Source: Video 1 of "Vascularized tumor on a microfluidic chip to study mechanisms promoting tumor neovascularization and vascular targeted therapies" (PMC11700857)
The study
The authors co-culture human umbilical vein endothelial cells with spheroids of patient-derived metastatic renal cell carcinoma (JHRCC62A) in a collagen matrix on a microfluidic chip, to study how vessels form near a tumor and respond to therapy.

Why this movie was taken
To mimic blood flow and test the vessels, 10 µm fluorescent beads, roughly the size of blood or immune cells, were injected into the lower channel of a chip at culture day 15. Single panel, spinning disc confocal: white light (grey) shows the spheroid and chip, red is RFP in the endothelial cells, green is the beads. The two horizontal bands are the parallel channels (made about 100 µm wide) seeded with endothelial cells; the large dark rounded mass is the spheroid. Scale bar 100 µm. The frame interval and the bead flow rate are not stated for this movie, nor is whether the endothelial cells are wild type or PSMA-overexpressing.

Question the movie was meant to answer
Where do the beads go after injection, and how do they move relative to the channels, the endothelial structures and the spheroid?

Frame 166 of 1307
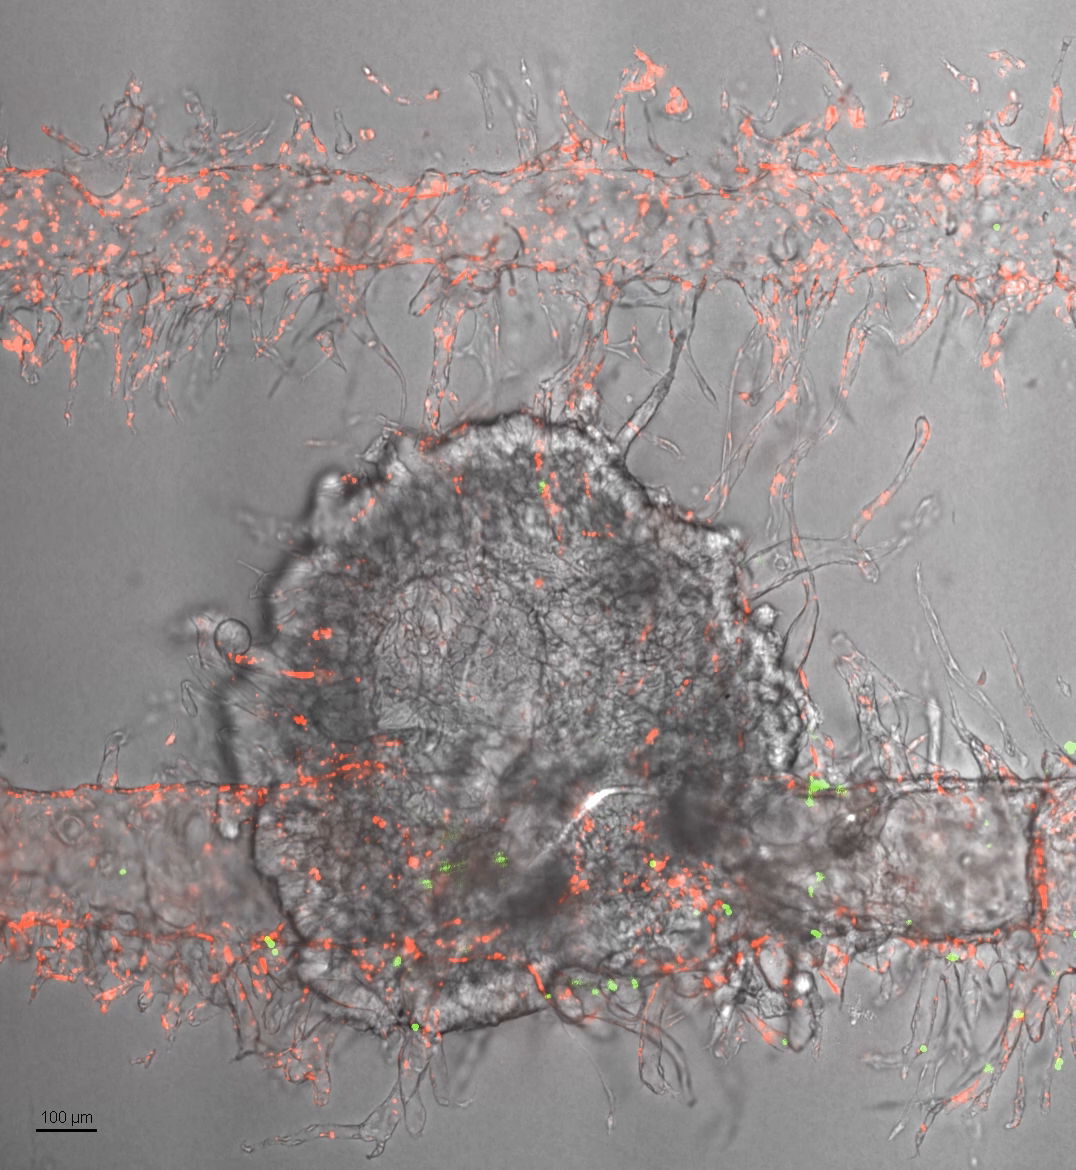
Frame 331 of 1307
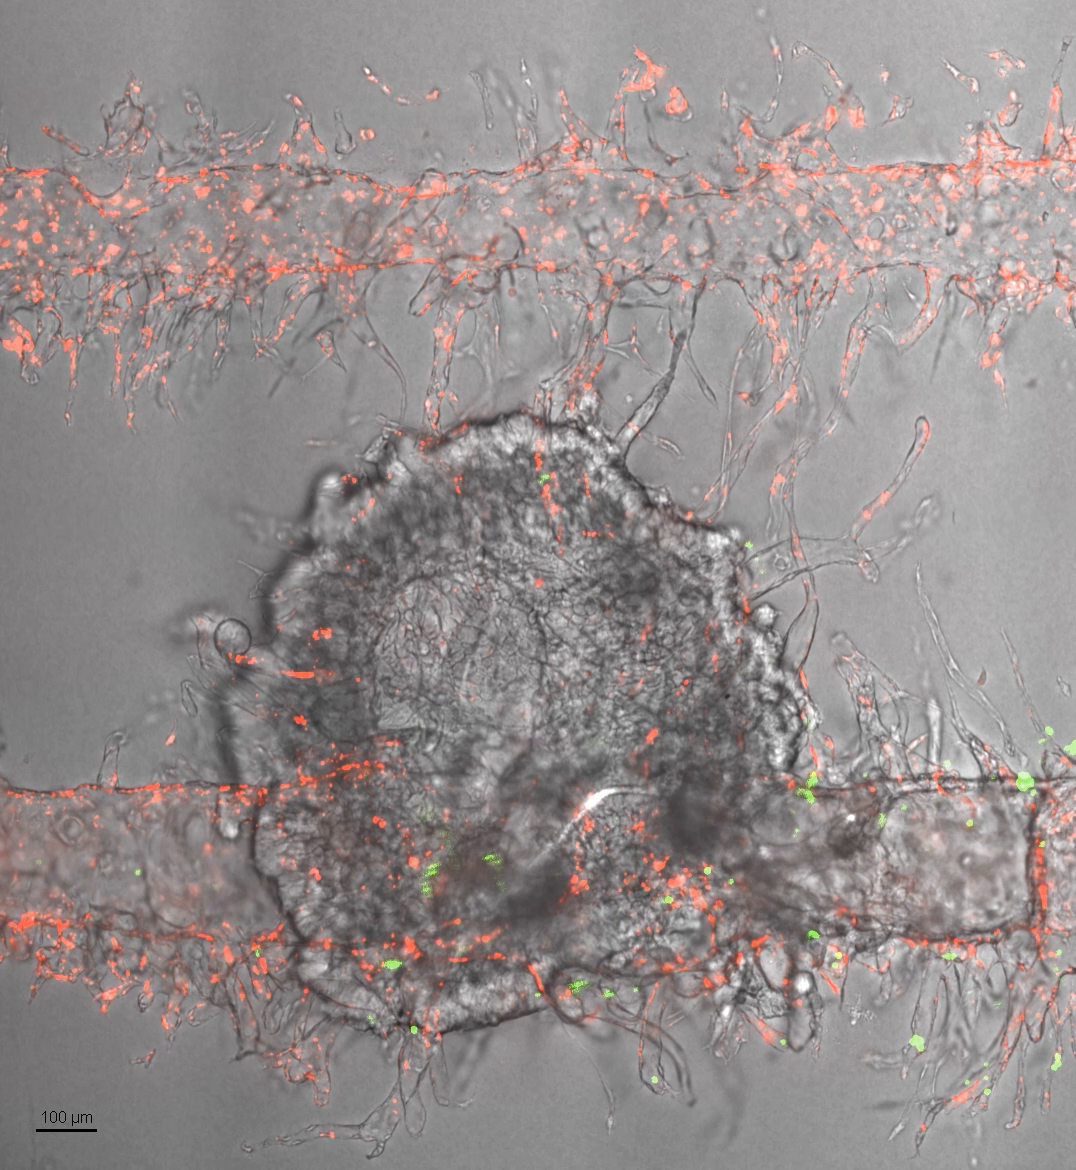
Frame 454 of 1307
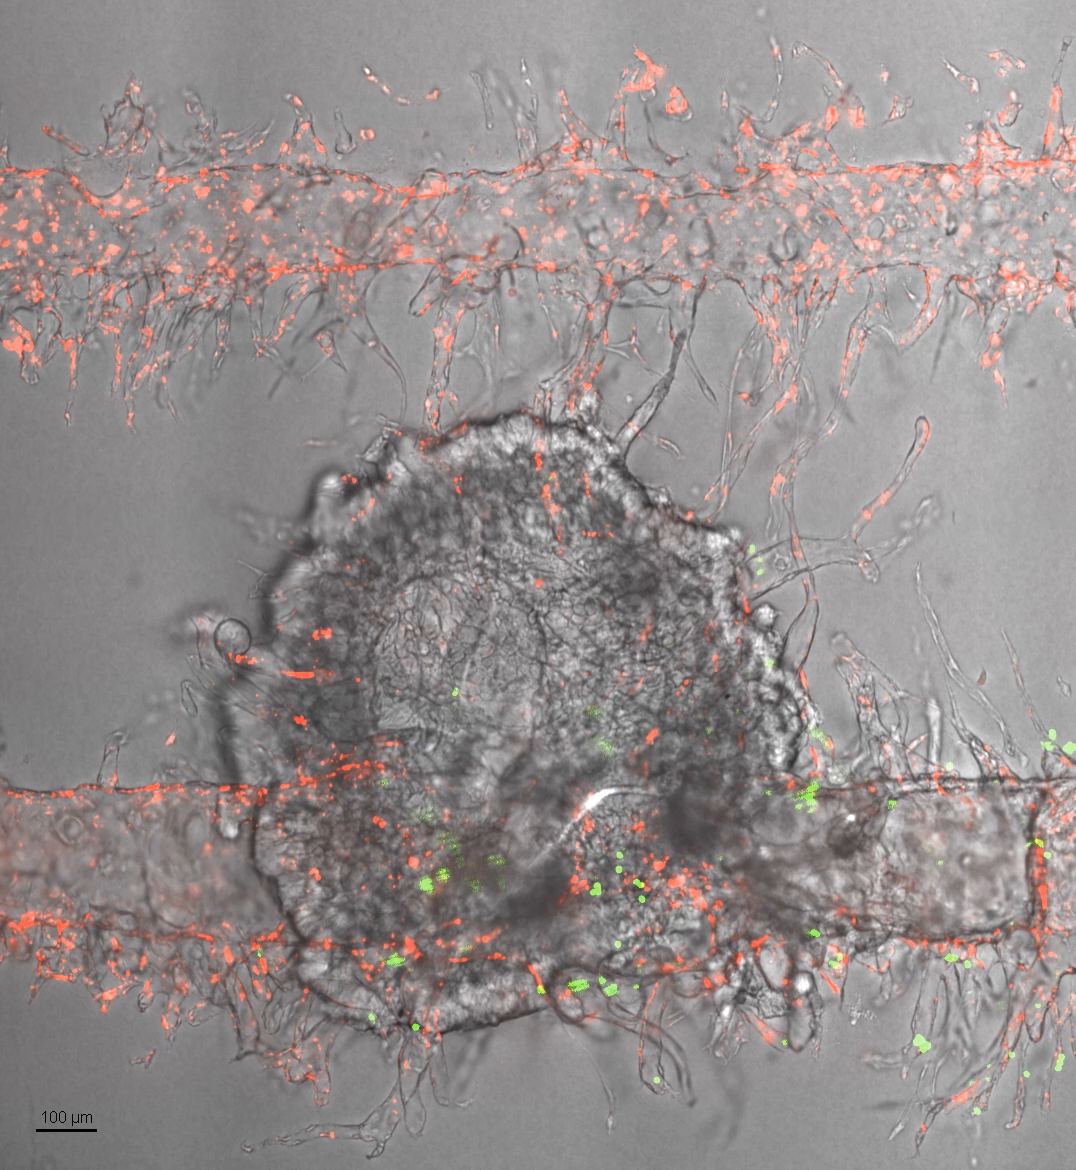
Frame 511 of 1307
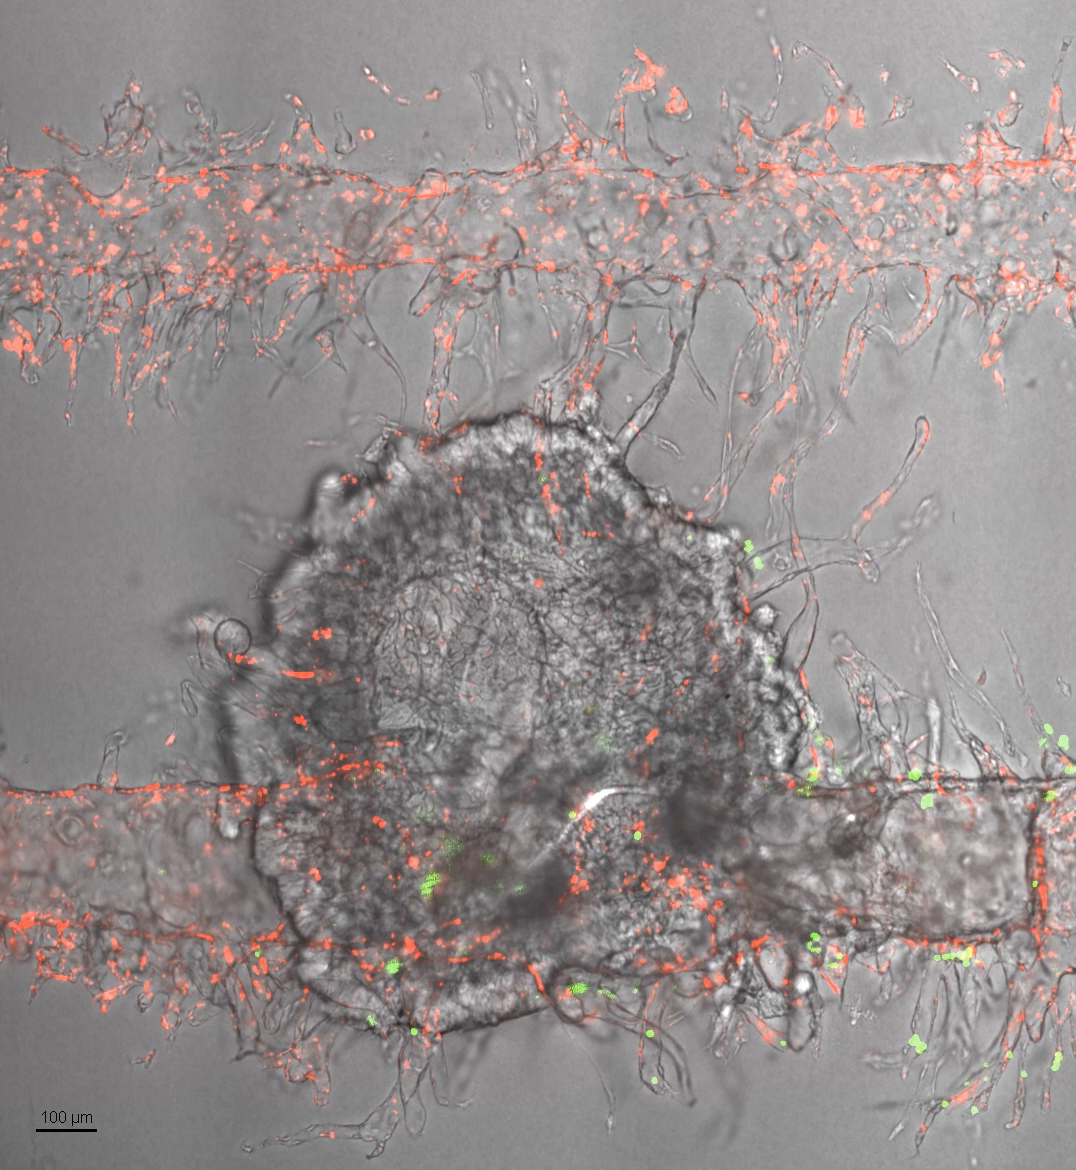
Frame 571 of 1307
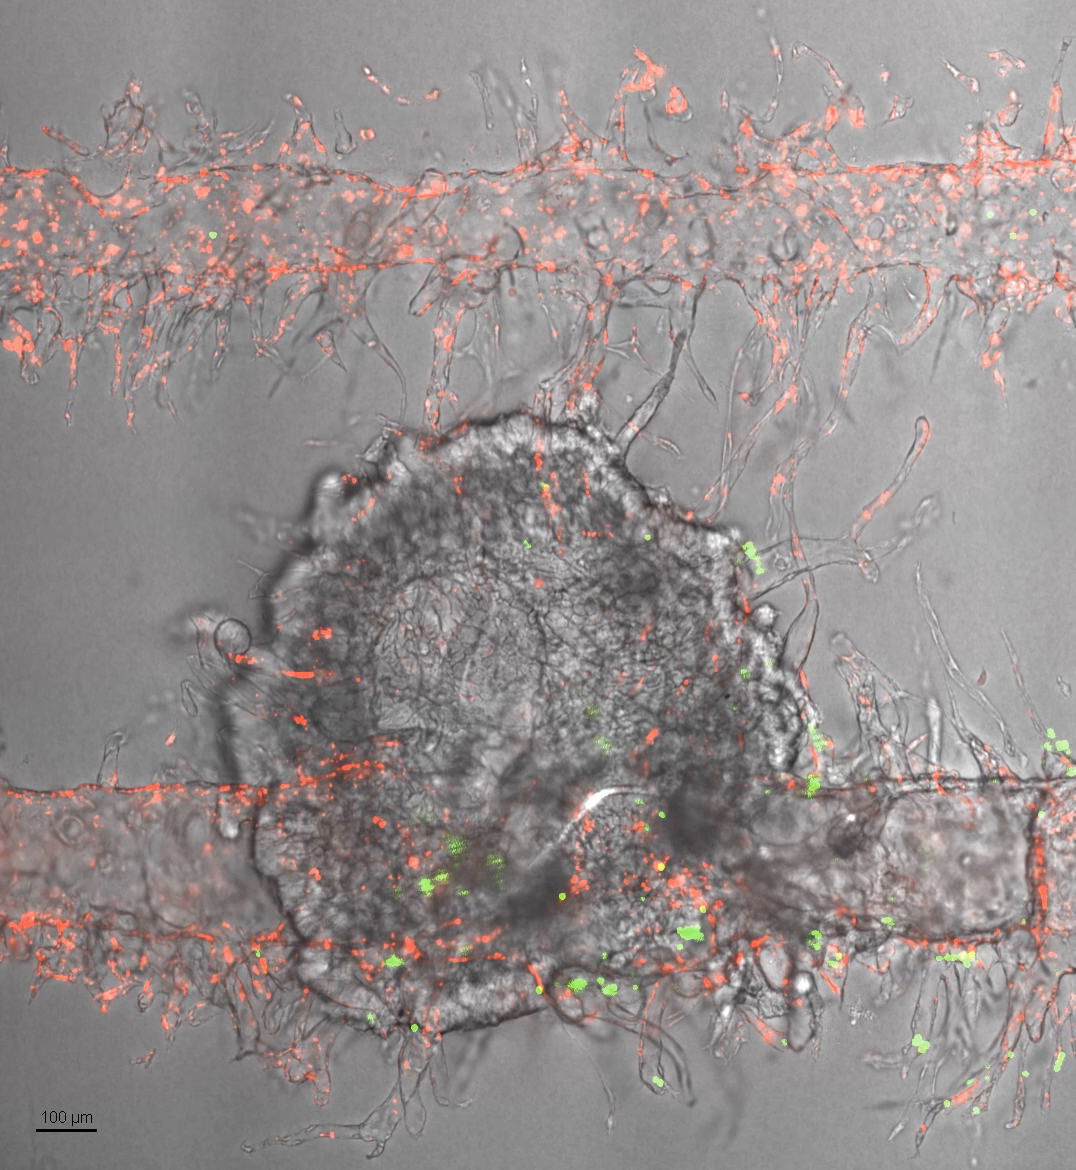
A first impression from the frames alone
Possible side circuit around or through the tumor, in parallel with the lower channel. Three separately noted movements have compatible directions. Beads move up just inside the right (upstream) margin (109-118, 928-934), one shifts about 60 µm leftward in the upper tumor (511-571), and several beads in turn move down over the left mid-tumor toward the lower channel (about 439-1099; similar positions recur at 448-454, 672-709 and 1082). Lower-channel beads run right to left, so pressure should fall in that direction. A narrowing at the dark flank would steepen the drop and could drive a slow bypass that leaves upstream and rejoins downstream. No bead is followed around the whole circuit, and depth is unresolved. If real, cell-sized objects would have a slow route past or into the tumor separate from the main lumen.

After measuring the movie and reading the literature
Tumor beads move back and forth with pulses
In one chip, beads at the left of the tumor do not simply drift one way: in 4 of the 18 longest tracks they clearly rise when the tissue around the channel expands and sink again as it recovers, and no bead was followed around the proposed bypass.

The first reader joined three bead movements into a possible bypass around the tumor. The movements are in the pixels; the one-way circuit is not supported. Depth, full-rate tracking, flow reversal and a second chip could not be tested, and all three bead videos show one recording.

The stills hide a rhythm. Lodged beads jump and recover together: four clusters above the lower channel move up while one below moves down, correlating at 0.77-0.88 after frame 560, with 21 detected onsets. This is expansion around the channel, which stage drift would not mimic. The grey and red layers cannot show it, because they are a still beneath live beads. That injection pressure drives it is inferred; the passages I read say the beads entered through the outlet port but mention no pulses.

On the right margin, four of five bright upward transits begin within 12 frames after an onset; the fifth comes before the nearest detected one. Beads gather there in a cluster that grows through the movie. The single upper-tumor bead moves about 65 µm left at frames 511-560, then remains to the end apart from small swings.

In the left mid-tumor, beads slide down but also rise at onsets. Velocity follows expansion rate (rho -0.43, outside the shifted null), strongly after frame 560 but not significantly before (rho -0.14, p=0.09). Four of the 18 longest tracks rise 17-29 px per onset and fall again, beyond the 1.6-8.3 px swing of lodged beads. Three clump episodes look the same by eye, with identity across skipped frames inferred.

Several results limit this reading. Twenty-two of 39 tracks end lower and none higher; tracked paths total 2005 px down against 669 px up. Missed fast upstrokes may contribute, but I did not measure that bias, so a net flow from above or out of plane is possible. Signal rises at 15 of 20 onsets in the middle zone, but only 10 rise against 9 falling at the top, and 10 against 8 in the zone nearest the channel, so the point of entry is not settled.

The link that a circuit requires is missing: no bead was followed from the upper tumor to the left region, and the gap holds beads in only two brief episodes.

The paper plots these tracks in Fig 3D and marks several beads in S9 as entry and lodging. What remains new is modest: in one chip, bead motion follows tissue expansion and partly reverses, so bead entry alone need not mean through-flow.

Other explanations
1. Pulsed to-and-fro motion plus a real net downward flow fed from above or out of plane: about 20%. For: 22 of 39 tracks end lower, 0 higher; all 4 clear two-way tracks end lower; beads appear near y 580-600 late. Against: linking may miss upstrokes. Not excluded.
2. One-way side circuit as first proposed: about 7%. For: entry upstream on the right and net descent on the left. Against: the upper-tumor bead stays put; no bead followed across; the gap (x 470-560, y 555-620) holds beads in only two episodes, 454-472 and 508-523, and in the second the bead moves away from the left region toward the upper site.
3. Left-region motion is only the elastic swing of the tissue: about 5%. Against: 17-29 px rises per onset in 4 tracks against 1.6-8.3 px for lodged beads. It may explain part of the smaller two-way tracks.
4. Stage drift, focus change or sedimentation: about 3%. Against: opposite motion above and below the channel, and reversal. The grey layer cannot test drift, as it is a still.

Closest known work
Nearest paper opened: PMC11700857 (the source, read in passages). Same beads and same tracks; it reports entry and lodging. What is left as new is the locking of bead motion to tissue expansion and the reversal in the left region, in one recording.
Seen only as search abstracts, none opened, so leads and not tests: PMC12412620 (pulsatile flow in mechanically tunable channels), PMC2963609 (blind-ended vessels in VEGF-driven growth), PMC10873332 and PMC7677310 (vascularised organoid or tumor chips). Five searches completed; no direct match found in titles and openings.

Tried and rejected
Grey-image registration as a motion or drift test: uninformative, the layer is a still. Lower-left channel single-bead direction: 33 pairs left, 21 right, so right-to-left flow was not cleanly confirmed there, probably through sparse sampling; upper channel 52 left, 10 right. The count of 18 of 39 two-way tracks as main evidence: replaced by 4 of 18, because the 8 px limit admits jitter and elastic swing. Filling from the channel side as shown: weakened, since the low zone gives 10 rises to 8 falls and the top zone 10 to 9. Video 3 as a repeat or as proof of paths: same recording, with some links spanning gaps. Overlay in a check failed for memory, redone in a check.

